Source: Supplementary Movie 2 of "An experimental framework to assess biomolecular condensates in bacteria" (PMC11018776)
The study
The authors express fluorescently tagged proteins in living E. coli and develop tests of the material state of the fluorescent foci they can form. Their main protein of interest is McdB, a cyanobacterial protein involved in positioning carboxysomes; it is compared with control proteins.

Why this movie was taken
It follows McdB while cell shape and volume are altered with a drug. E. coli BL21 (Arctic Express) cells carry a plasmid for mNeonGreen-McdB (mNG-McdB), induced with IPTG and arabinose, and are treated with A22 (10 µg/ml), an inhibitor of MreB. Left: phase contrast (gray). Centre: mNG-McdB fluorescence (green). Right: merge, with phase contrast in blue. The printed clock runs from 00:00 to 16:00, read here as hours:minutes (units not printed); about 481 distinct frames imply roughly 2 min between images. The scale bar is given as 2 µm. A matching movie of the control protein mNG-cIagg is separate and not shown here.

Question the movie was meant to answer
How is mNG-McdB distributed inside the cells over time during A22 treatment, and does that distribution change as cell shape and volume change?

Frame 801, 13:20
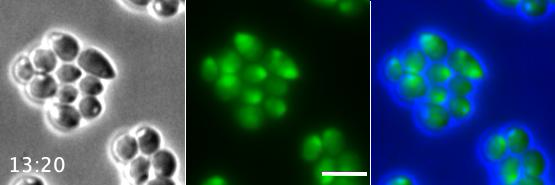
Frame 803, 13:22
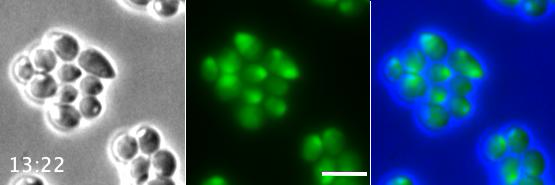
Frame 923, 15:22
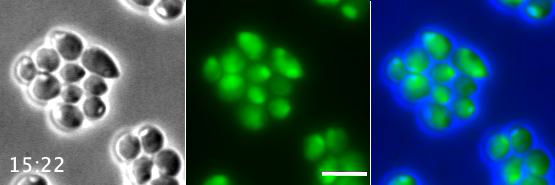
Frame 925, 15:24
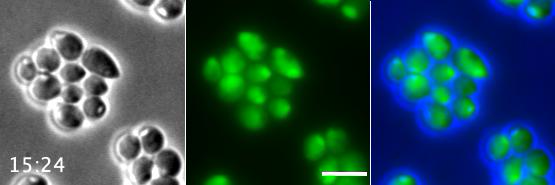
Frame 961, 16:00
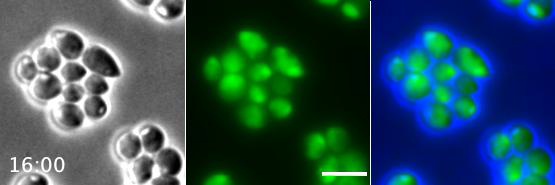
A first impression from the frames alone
The longest-lasting McdB-rich regions sit in tapered cell ends. Seen: the upper-right cell keeps its bright region in the pointed pole, the upper small central cell keeps its bright body at a pointed end, and the top cell stays brightest toward its narrower outer end until late. The rounder bottom cell is diffuse, and the lower-right cell fills. Inference: local geometry, rather than total cell volume, may decide where an assembly survives, for example by confining it in a pocket the nucleoid cannot enter. The causal order could also be the reverse: a dense polar body or old inert wall might keep that end pointed. Thinner ends also blur less, so part of the sharpness may be optical. The notes treat only the upper-right cell in this way.

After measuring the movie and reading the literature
Pointed ends keep McdB, but not only they
In drug-swollen bacteria two of the brightest lasting McdB patches sit in pointed cell ends, but six of ten patches elsewhere kept a similar share of their sharpness, and this one small field cannot tell whether shape, inherited position or early patch strength decides which last.

What cannot be tested comes first. There is one McdB field with A22, no DNA stain and no z-stack, so neither nucleoid exclusion nor a shape-driven cause can be decided here.

As A22 turns these rods into swollen cells, McdB foci soften while the cytoplasm brightens. Two of the three places named by the first reader are as described: the upper-right cell and the small upper central cell keep bright McdB in a pointed end. Thinness does not explain it, since the foci are about 1.5 to 2.3 times brighter than a uniform fill predicts. The top cell is nearly round by frame 741.

Pointed ends are not the only survivors. Keeping at least half of the early normalised sharpness was seen in 2 of the 3 named foci and in 6 of 10 others, including the lower-right cell that was said to fill; the count shifts with filter scale, but the fraction kept never differs between the groups (p at least 0.37). The mid-right cell looks pointed and yet becomes nearly uniform.

Some measurements favour the first reader. The named foci end with higher absolute contrast at three of four scales, though they were chosen for being bright. Within the upper-right cell, which has a focus at each end, normalised sharpness falls alike (0.58 and 0.57 kept). Measured against the cytoplasm between them, however, the pointed end finishes at 1.56 and the blunt end at 1.10, almost level with its surroundings. The pointed focus was also the stronger at the start, so this single comparison cannot separate shape from size.

Early strength is not a sufficient answer either. It ranks late absolute contrast (rho 0.77-0.87), much of which is autocorrelation, but not the fraction kept.

Time order is informative. Foci are in place by frames 165-193 while the cells are still rods. By lineage, read by eye, the main focus is at the older end in 9 of 10 cluster cells, two of them faint. The upper-right tip then widens by 16% and the blunt end by 45%. The simplest reading is that a pointed end is a retained rod pole that already held a focus. This does not explain why other old-end foci fade.

The paper reports nucleoid-excluded foci near curved sites and dispersal under A22; Fig. S1c shows this field without comment on tapered ends, and the authors conceded incomplete dissolution in review. Polar placement through nucleoid exclusion is established. What is left as new is one cell with unequal ends, which needs many cells, a DNA stain and z-stacks.

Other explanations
1. A tapered end favours survival (about 25% as a tendency; below 5% as a strict rule). For: E tip outlasts E blunt when measured against the cytoplasm between them (1.56 against 1.10); higher late absolute contrast of the named three at sigma 2-4. Against: 6 of 10 other foci keep at least 0.5 of their sharpness, G is pointed and fades, no difference in fraction kept (p at least 0.37), curvature against shell contrast rho 0.27, p=0.45, n=10 with imperfect contours. Deciding tests (confocal stacks, DNA stain, many cells) cannot be run here.
2. The dense body keeps the end pointed (about 10%). For: the paper says foci wet the membrane and change local morphology; E. Against: I and E blunt hold foci in ends that are not pointed; G is pointed almost without one; in the cIagg movie ends with bodies become round, by eye.
3. Optics (about 10%). Thinness alone is contradicted for E and F, but haze in thick or tilted cells (B, C, J) can lower their apparent persistence.
4. Neighbour pressure shapes F and G (about 5%); not testable.

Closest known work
Nearest: PMC11018776 (opened): same field; polar, nucleoid-excluded, curvature-associated foci and, in review, incomplete dissolution. New here: only the per-focus comparison and E's unequal ends.
PMC3636022 (opened, selected passages): aggregates collect in nucleoid-free old-pole and mid-cell regions. Same placement; differs: misfolded protein, rods, no A22.
PMC5966378 (opened, selected passages): reversible DnaK-IpaC complexes confined to one pole by nucleoid occlusion. Same: dynamic assembly at a pole; differs: protein, no swelling.
PMC5364426 (opened, selected passages): chemoreceptor clusters follow membrane curvature in deformed cells. Differs: membrane receptors.
PMC4123723, PMC3660305 (abstract openings in search only): polar aggregates through nucleoid occlusion.
Searches for condensate persistence in A22-rounded cells gave nothing closer.

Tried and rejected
My first conclusion, that E's two foci persist equally and that early strength explains persistence, did not survive the added check: equality holds for normalised sharpness at every scale but not for contrast against the cytoplasm between the foci, and early strength does not predict the fraction kept. Watershed segmentation failed at phase-bright spots and E's tip. Curvature values of C and H are not credible. Curvature at the focus correlated with p99/median (rho 0.67, p=0.03), which favours the first reader, but contour cusps at foci drive part of it and cell area did as well (rho 0.64). The automatic tracker lost E's tip falsely; guided positions replaced it. Two tracking scripts gave nothing or only two foci. The uniform-fill model was discarded for D and C, whose foci lie outside the dark contour.

